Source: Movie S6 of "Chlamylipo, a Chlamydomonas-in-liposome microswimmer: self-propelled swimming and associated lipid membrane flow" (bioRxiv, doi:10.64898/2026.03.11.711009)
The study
The authors enclose living Chlamydomonas reinhardtii, a green alga with two flagella, in giant lipid vesicles ("chlamylipos") and study their motion, membrane shape, and flow in the membrane and in the fluids on either side.

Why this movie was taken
To follow the internal fluid. Tiny fluorescent beads were enclosed with the alga as tracers; beads within about 1 µm of focal depth are followed. The view is called the median plane (m-plane), perpendicular to the plane containing both flagella. Greyscale; right, wider view; left, enlargement of the red-boxed region. Coloured tracks are drawn over the beads; no colour key is given. The large bright oval is not labelled. Strain is not stated for this movie (probably wild type). Recorded at 600 fps (about 1.7 ms per frame), played at 1/100 speed; 39 frames would be about 63 ms if none were skipped. No clock or scale bar is visible. The caption cites Fig. S4, probably meaning Fig. 4, middle row.

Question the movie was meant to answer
How, if at all, do beads in the internal fluid move in this view, in what direction and on what time scales?

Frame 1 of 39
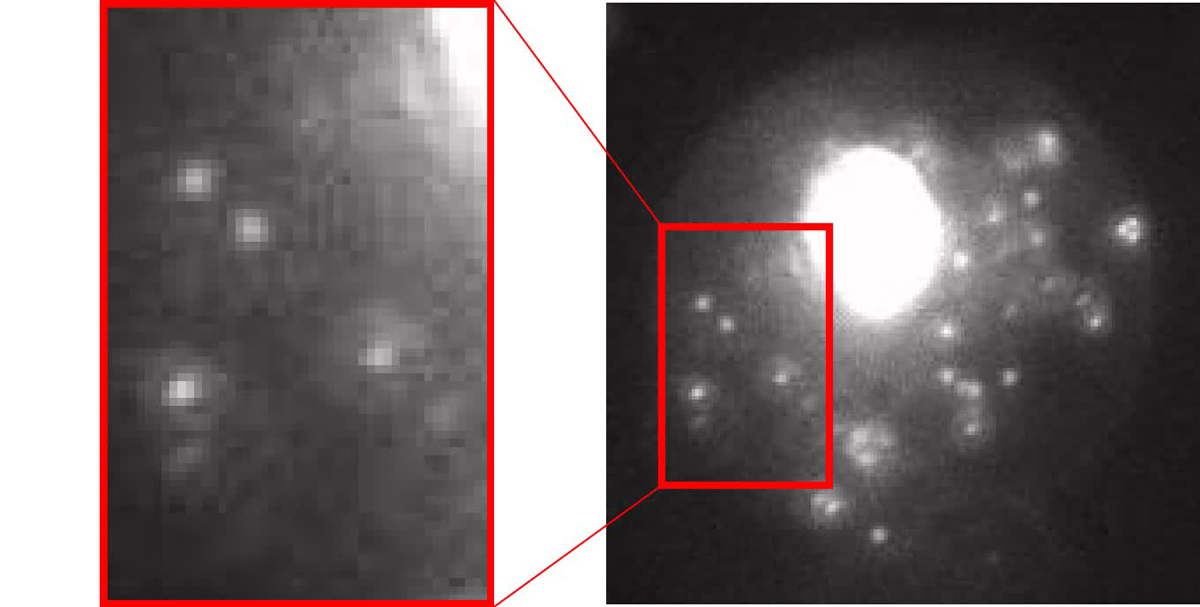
A single Chlamydomonas cell is shut inside a fluid-filled giant lipid vesicle, where its flagella can stir the enclosed fluid and push on the membrane. The saturated oval is probably the alga itself, its chloroplast glowing by chlorophyll autofluorescence, and the faint halo several cell widths across probably marks the vesicle's interior. The cell sits off-centre, nearer one side of the vesicle. The flagella carry no label and cannot be seen, so neither the cell's front end nor the beat phase can be read.

In free-swimming cells, the two flagella beat a breaststroke at roughly 50 Hz, pulling fluid back in the power stroke and partly returning it in the recovery stroke. At this scale viscosity dominates, so fluid responds almost at once to each stroke. Beads should therefore oscillate with the beat, and any difference between strokes should leave a net drift. One beat would span about 12 recorded frames, so this clip could hold about three.

The tracers now lie in the fluid around and beyond the cell; the sharp points are near focus and the blurred or ringed ones are above or below it. The enlarged region holds four sharp beads beside the cell. No tracks are drawn yet, and one frame cannot show whether the fluid is moving.

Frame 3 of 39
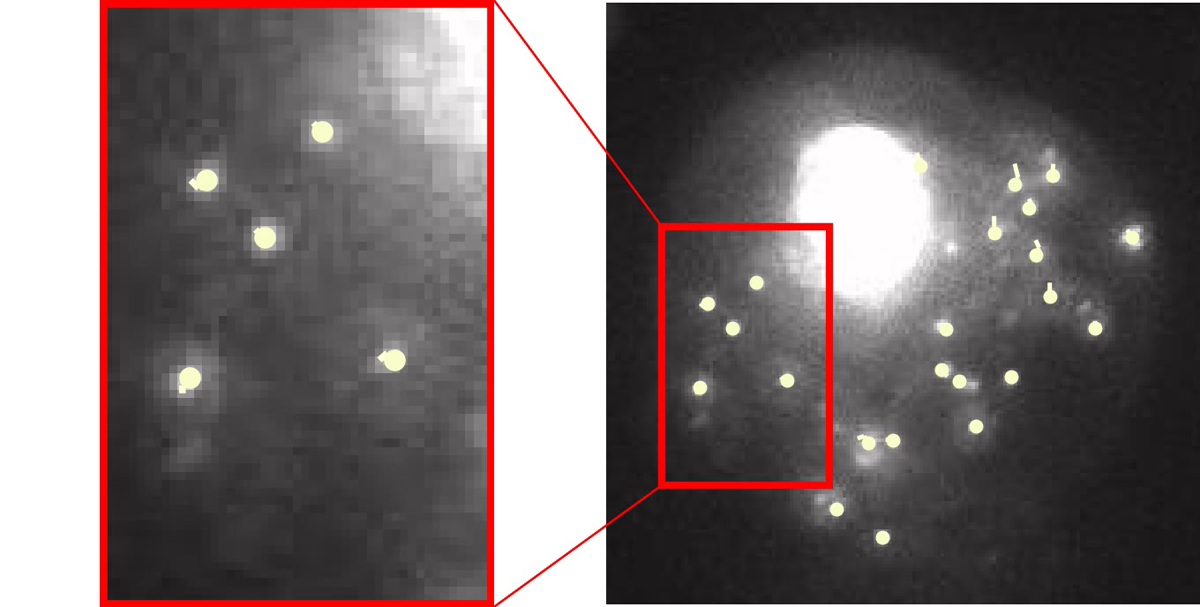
The alga and its internal fluid are now moving together, in opposite directions on one flank. The cell advances along its long axis by about an eighth of its length in roughly 3 ms, toward the nearby vesicle wall. Beads on the open flank instead move back past it, leaving tracks that trail ahead of them. Beads on the other flank and behind the cell shift much less, mostly inward.

This coherent, position-dependent motion points to flow rather than Brownian jitter. The flagella are probably in a power stroke, thrusting the body forward, while the closed vesicle forces displaced fluid to return alongside it and fill in behind. A recovery stroke with the body recoiling would look similar, since the front end is unseen.

The vesicle outline ahead also seems to gain a shoulder, perhaps because the cell is pushing on the membrane. Less than a third of a typical beat has passed, so reversal or net drift cannot be judged yet.

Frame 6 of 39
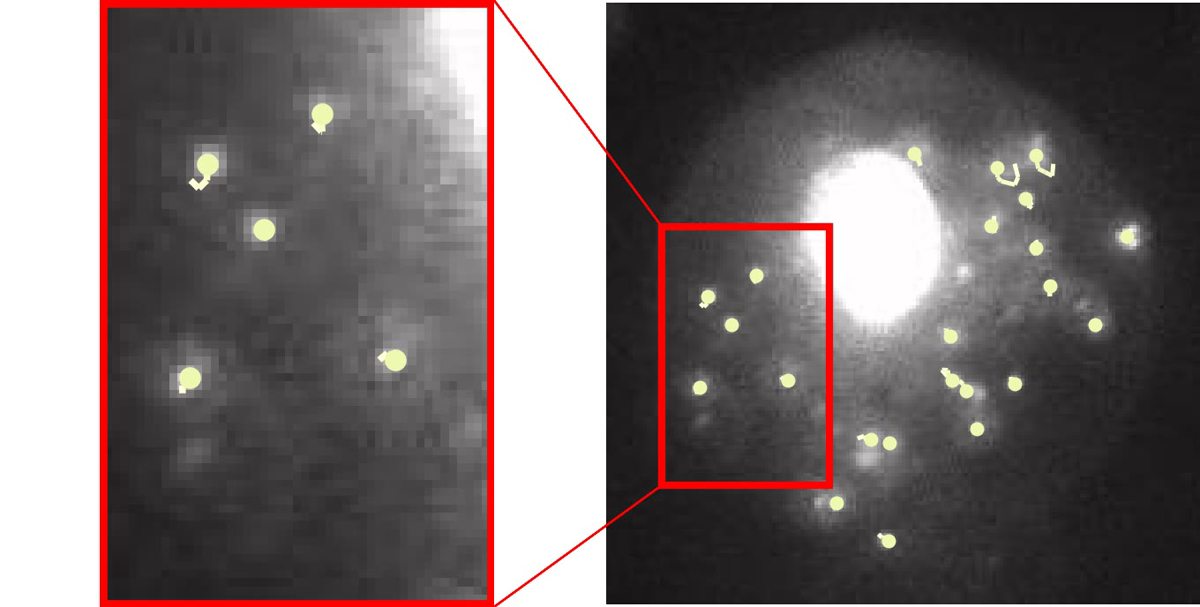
The alga has reversed, and the internal fluid has reversed with it, as expected when viscous fluid follows a beating swimmer almost without delay. The cell turns back from the nearby wall slowly at first and then faster, retreating by roughly a seventh of its length in about 5 ms and shifting slightly toward the open flank. Beads on both flanks now move the opposite way, toward that wall, while those just behind the cell are pushed outward, so fluid is probably being displaced by the body and returning around it.

Many open-flank beads nearly retrace their paths, but two level with the leading end swing inward first and then forward, drawing open hooks. Their flow is therefore not a simple reversal of the last stroke. In this view the flagella should beat mainly above and below the focal plane, so fluid they draw in or push out through the plane may add this sideways part, though the flagella remain unseen.

The membrane's shoulder has smoothed out, consistent with the push easing. The first advance was already under way when the clip began, so its size cannot be compared with this retreat; net drift needs a full cycle.

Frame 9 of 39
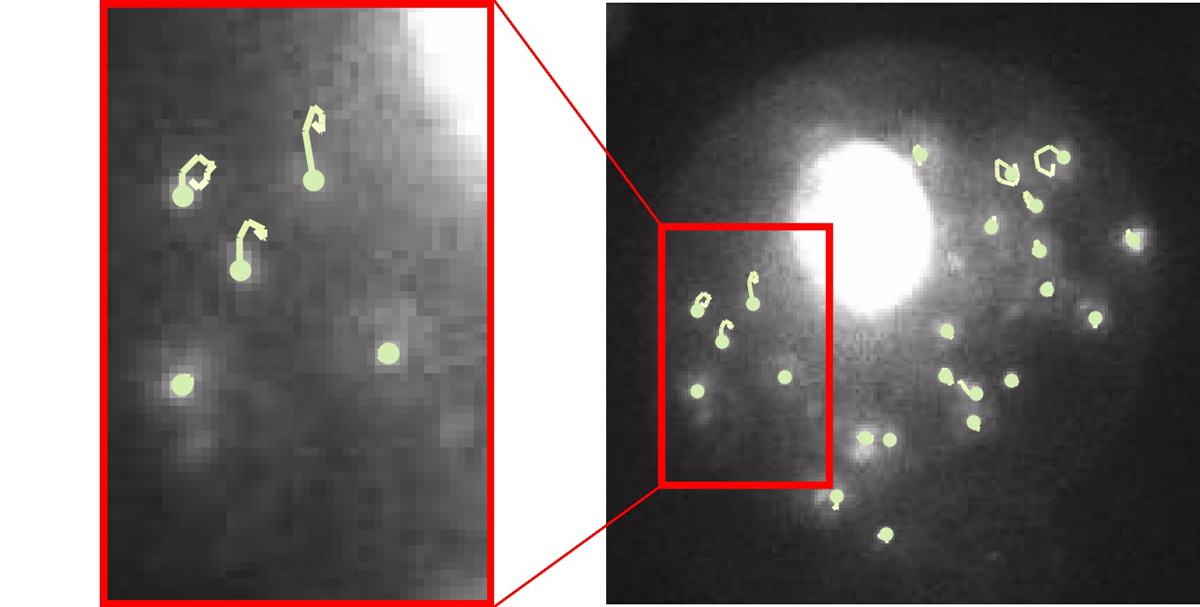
The alga has ended its retreat and begun a second advance, while the enclosed fluid has gone from forward flow to backward flow along the flanks. The cell backs up for one more frame, then advances about a seventh of its length in roughly 3 ms, drifting away from the open flank. Beads behind it mostly follow, filling in its wake. Backward flow on the boxed flank is strong, and fastest for the bead nearest the cell, which fits a power stroke, though the flagella remain unseen.

Several beads move outward before turning back, so paths on the two flanks curl with opposite handedness, roughly mirror images. Such loops suggest that the flagella drive the fluid through a non-reciprocal beat, because simple back-and-forth body motion would tend to make beads retrace their paths. One loop nearly closes, but some neighbours overshoot their starting points. Net drift remains uncertain, and fading beads may be leaving the focal plane.

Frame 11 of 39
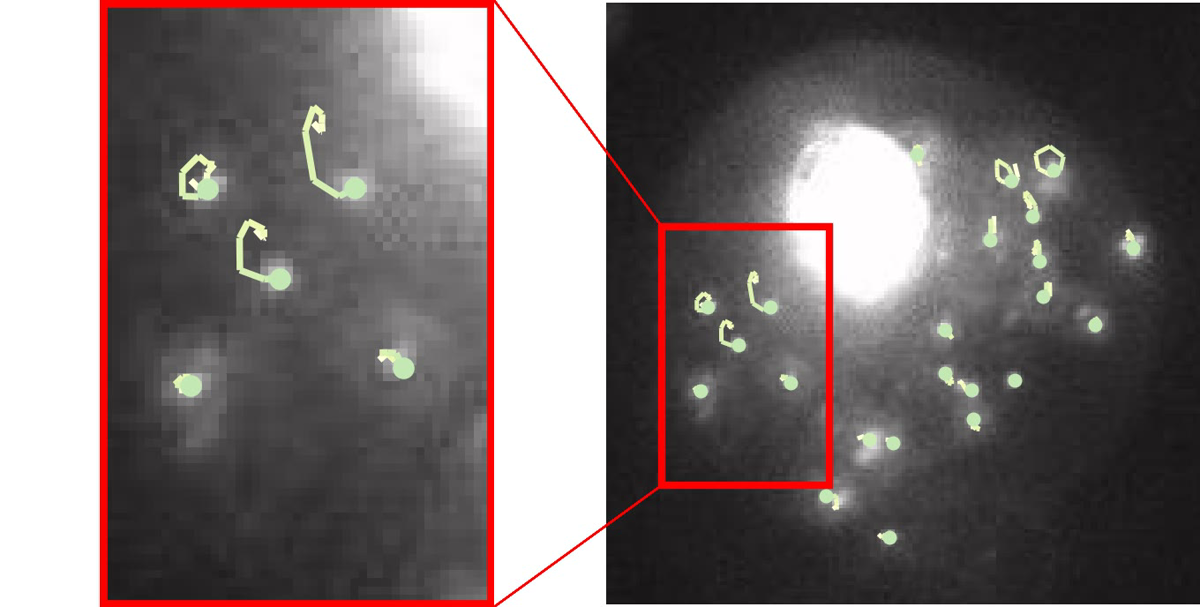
The alga's second advance is ending, and the fluid beside it is turning the last corner of a loop. The cell gains about 7% of its length in the first 1.7 ms and only about 1% in the next. Backward flow continues on the open flank, but beads on the boxed flank swing inward toward the cell, and two then edge forward. With the flagella beating mainly above and below this plane, the inward swing may replace fluid they carry elsewhere in the closed vesicle.

This advance tops out about 7.5 frames (roughly 13 ms) after the first, so one cycle has passed and the rhythm is near 80 Hz, faster than the 49 ± 5 Hz reported for pipette-held cells (PMC7014799).

Beads can now be compared at matching phases. The outermost boxed bead has come back almost to where it was when the first advance ended. The two boxed beads nearer the cell lie about 11% and 15% of a cell length further back, so fluid close to the cell probably drifts backward during a cycle, although one cycle, and a faint bead nearest the cell, cannot establish this.

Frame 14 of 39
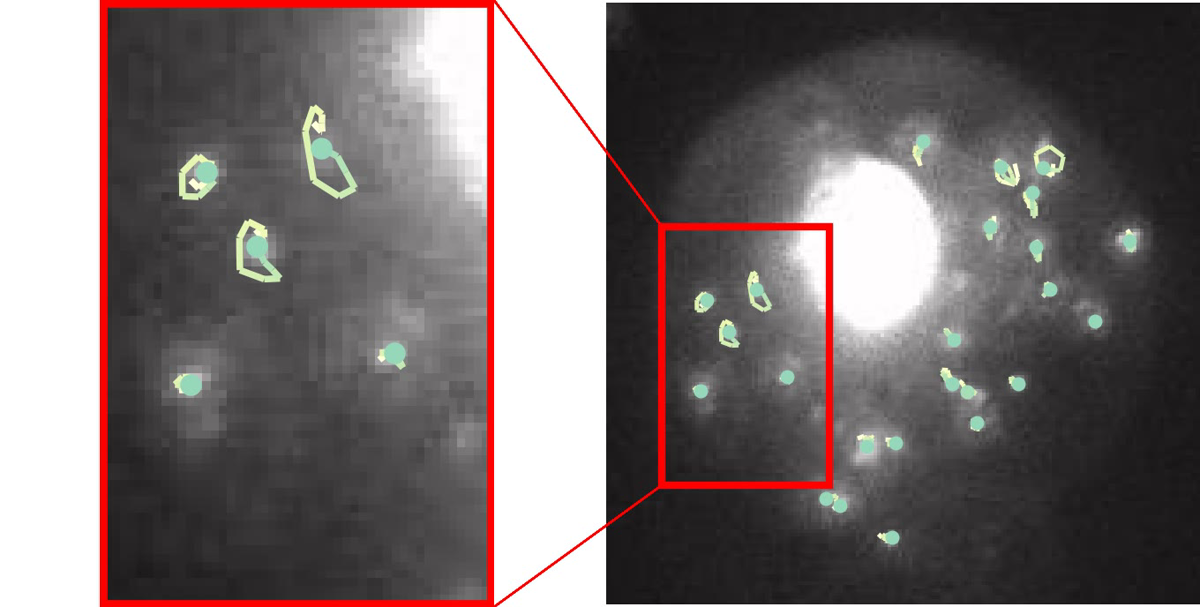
The alga is retreating again, probably in a second recovery stroke, and the enclosed fluid streams forward past it. The cell leaves the nearby wall at increasing speed, covering about a sixth of its length in 5 ms and shifting toward the open flank, much as in its first retreat. Beads on both flanks move forward, while those just behind are pushed away. Fluid is thus probably displaced at the rear and returned into the space opening ahead; beads farther away move much less.

The two boxed beads nearest the cell run forward and outward and seem almost to close their loops. Yet at the same phase of the previous retreat they lay further forward, by about 5% and 10% of a cell length, while the outermost looping bead is back within about 3%. Near the cell, then, the fluid appears to slip backward a little each beat, on top of a much larger oscillation. The loops also keep an open area, so forward and backward flow take different routes.

The two retreats begin about 7.5 frames apart, or roughly 13 ms, so this cell beats faster than 50 Hz.

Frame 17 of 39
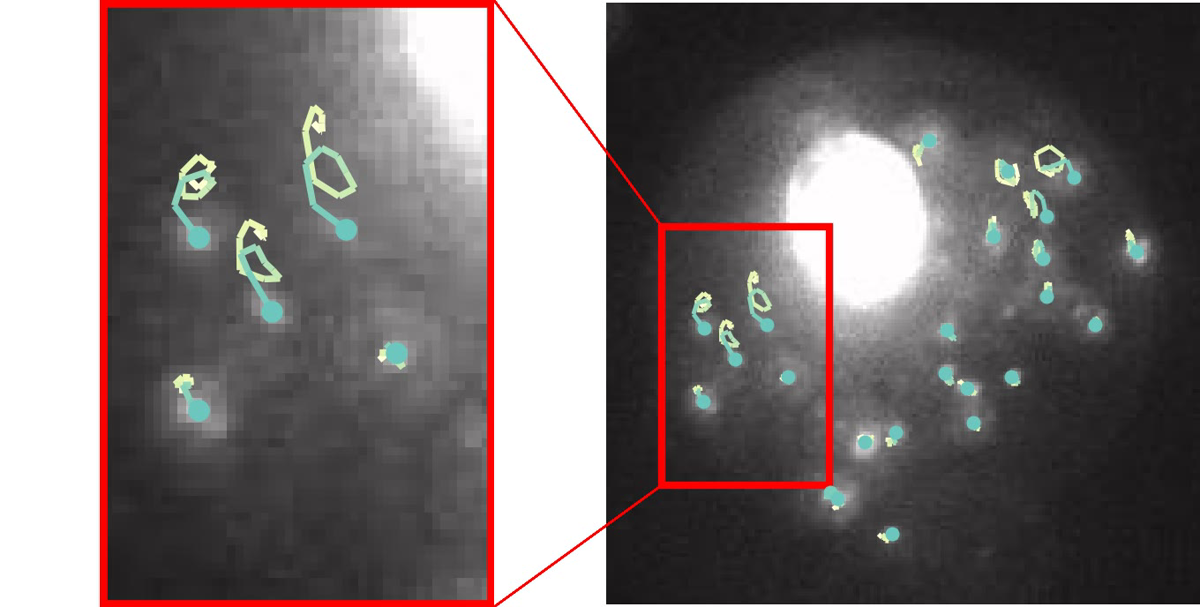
The alga has turned from its second retreat into a third advance, probably another power stroke, and the fluid flows backward along both flanks. The cell creeps back for one more frame, then advances about 16% of its length in roughly 3 ms, sliding away from the open flank. Flank beads first swing outward and then run backward, with boxed ones also turning inward, while several beads behind the cell follow it into its wake.

This advance starts 7.5 frames after the last, so the rhythm holds near 80 Hz.

The cycles are not identical. Three boxed beads and the outermost looping bead on the open flank now leave their previous loops, and a nearly still boxed bead also moves backward. Backward slip on the boxed flank, clear until now only near the cell, may thus be spreading to the outer beads. The body's surge is similar to the last, so the flagellar stroke, its plane or the cell's orientation in the vesicle may have changed. The next recovery stroke will show whether the beads return.

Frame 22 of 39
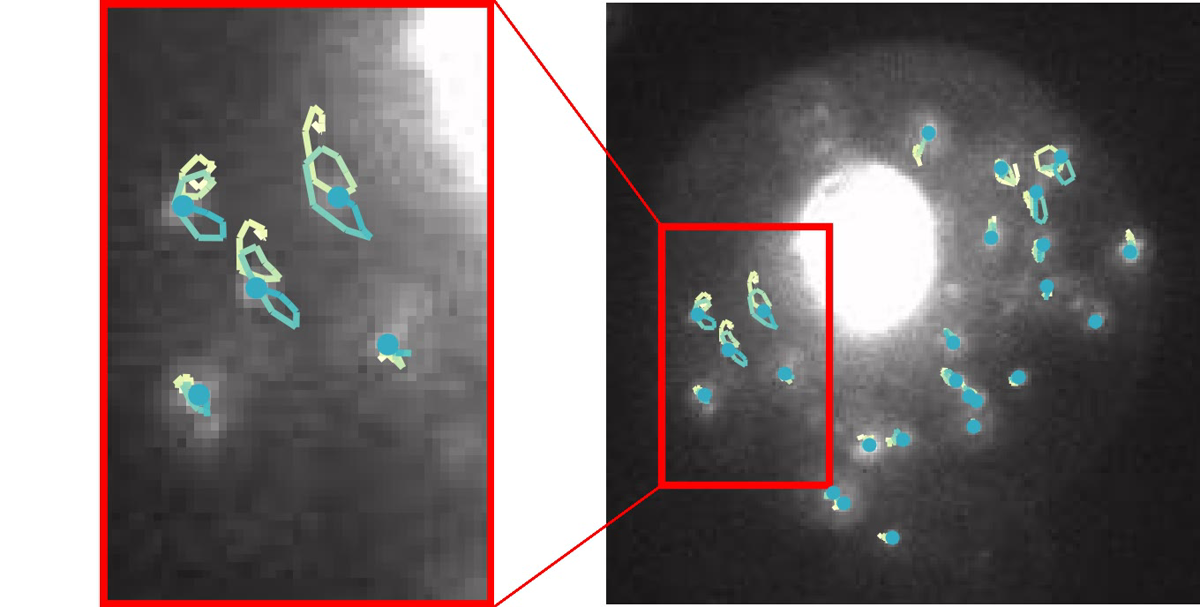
The alga finishes its third advance and swings into a third retreat, probably another recovery stroke, reversing the internal flow with it. The cell gains about 5% of its length in the first 1.7 ms, then backs away by roughly a fifth in the next 7 ms, slowly at first and again sliding toward the open flank. This turn comes about seven to eight frames after the last, so the rhythm holds.

Boxed beads turn inward just as the cell slows, then run forward and outward. Open-flank beads also run forward, while those just behind the cell are pushed away as its rear displaces fluid.

The flow returns the boxed beads only partway: their new loops lie behind the earlier ones. This suggests net backward transport on that flank, superimposed on the oscillation. Beads well behind the cell shift far less, so whole-vesicle motion is an unlikely explanation. The retreat may not be over, however, so the drift could still shrink.

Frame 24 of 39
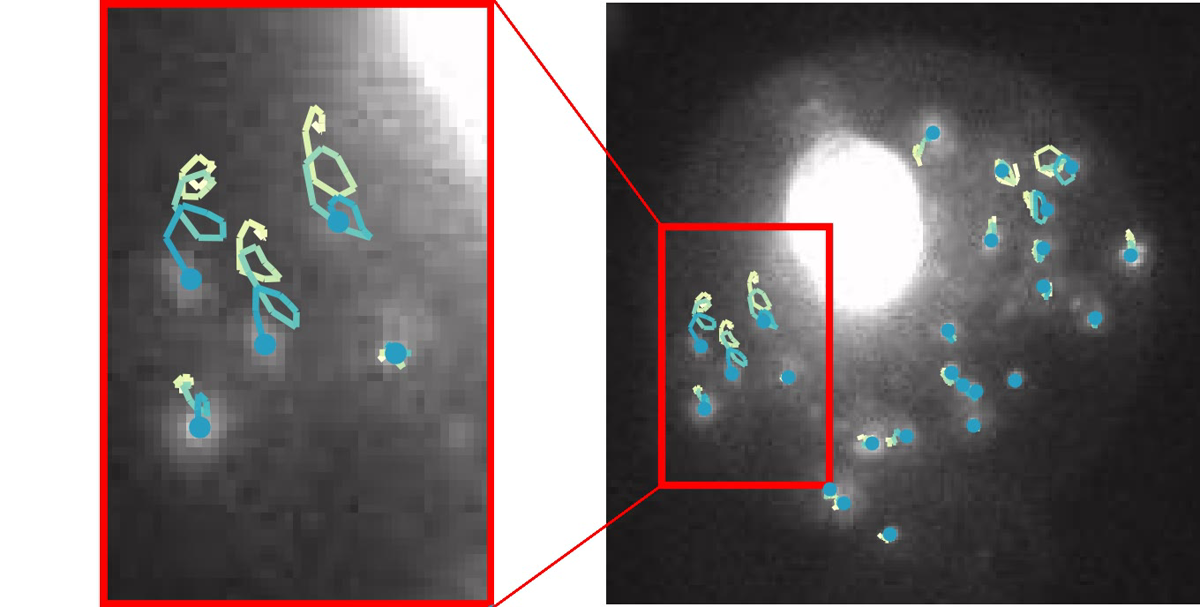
The alga has begun a fourth advance, probably another power stroke, and the enclosed fluid again runs backward along its flanks. The cell gains about 4% of its length in the first 1.7 ms and 11% in the next, sliding toward the boxed flank. The advance starts seven to eight frames after the last, so the rhythm holds.

The retreat had thus already ended when the boxed beads had returned only partway, which supports net backward transport there over that cycle. The outer boxed beads first swing outward or straight back, then run backward about as far as the cell advances, or farther. The bead nearest the cell moves much less, reversing the earlier pattern, perhaps because the advancing body drags nearby fluid forward or the bead lies at another depth. Body displacement alone would hardly move outer fluid this fast, so the unseen flagella probably drive much of it.

On the open flank, only two beads shift clearly, outward and backward, while several behind the cell follow it.

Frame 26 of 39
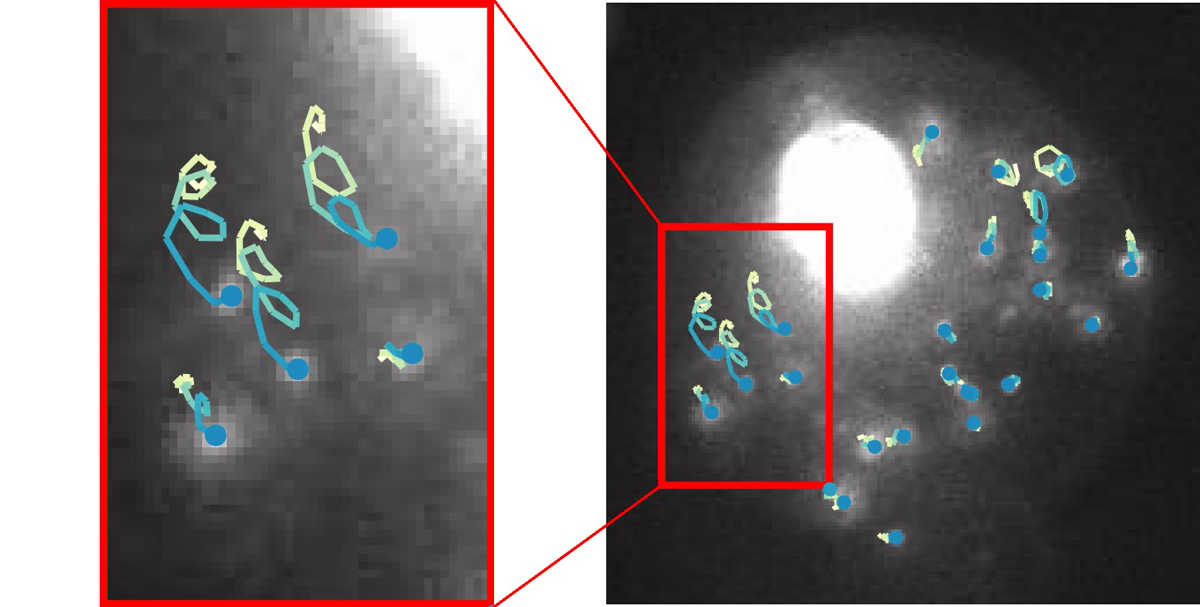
The alga's fourth advance is running out, probably near the end of a power stroke, and the surrounding fluid turns inward. The cell gains about 7% of its length in the first 1.7 ms and only about 2% in the next, still sliding a little toward the boxed flank. Boxed beads move inward and backward, then inward and level or slightly forward. This repeats the end-of-advance turn seen in earlier cycles.

The cell and these beads approach each other, so the body's sideways push cannot explain the flow; incompressible fluid must escape elsewhere, probably above or below this plane, where the flagella should beat. Several open-flank beads also run backward and slightly inward.

The bead nearest the cell now moves as far as its neighbours, so my idea that it was shielded by depth or body drag looks weaker; it may simply lag in phase. Boxed beads remain well behind their earlier loops, but the coming retreat must show how much is net transport.

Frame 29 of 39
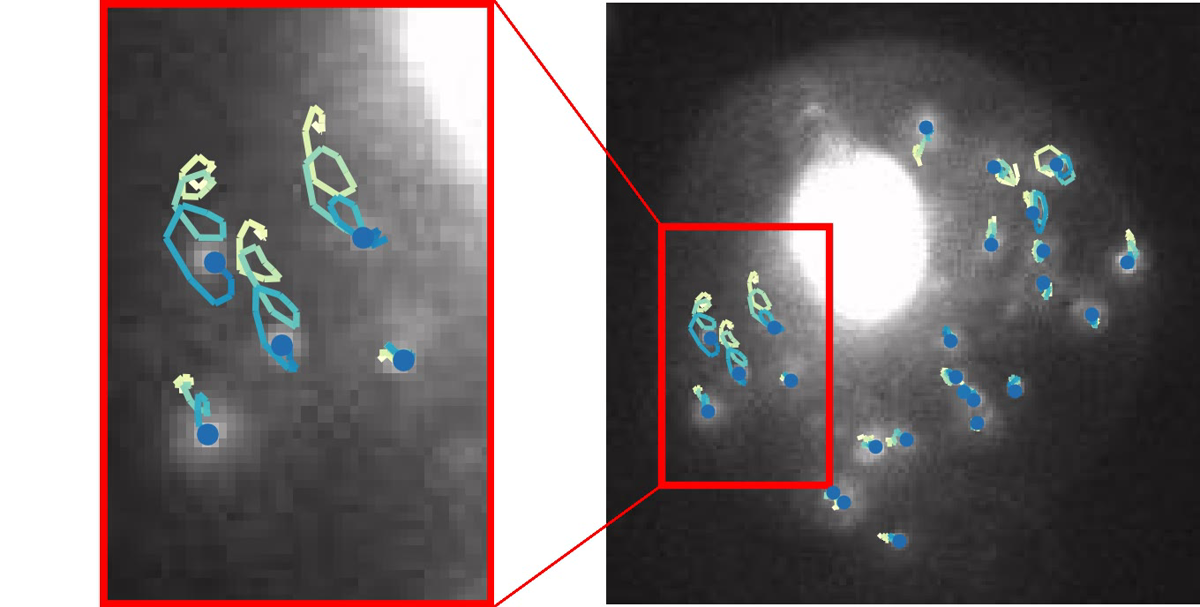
The alga starts a fourth retreat, probably another recovery stroke, and the enclosed fluid again runs forward along its flanks. The cell backs away by only about 2% of its length in the first 1.7 ms, then 4% and 10%, sliding toward the open flank. The turn comes about eight frames after the last, so the rhythm holds.

The two outer looping boxed beads run forward almost from the start, and the outermost makes its largest step while the body barely moves, slowing as the cell speeds up. This flow is therefore not simply slaved to body displacement, which fits driving by the unseen flagella. Open-flank beads move forward, many also inward, while those just behind the cell are pushed away.

The outer boxed beads have recovered only part of their backward excursion, so net transport remains unsettled. The bead nearest the cell zigzags and is hardly visible in the cell's glow, so my phase-lag reading is unreliable.

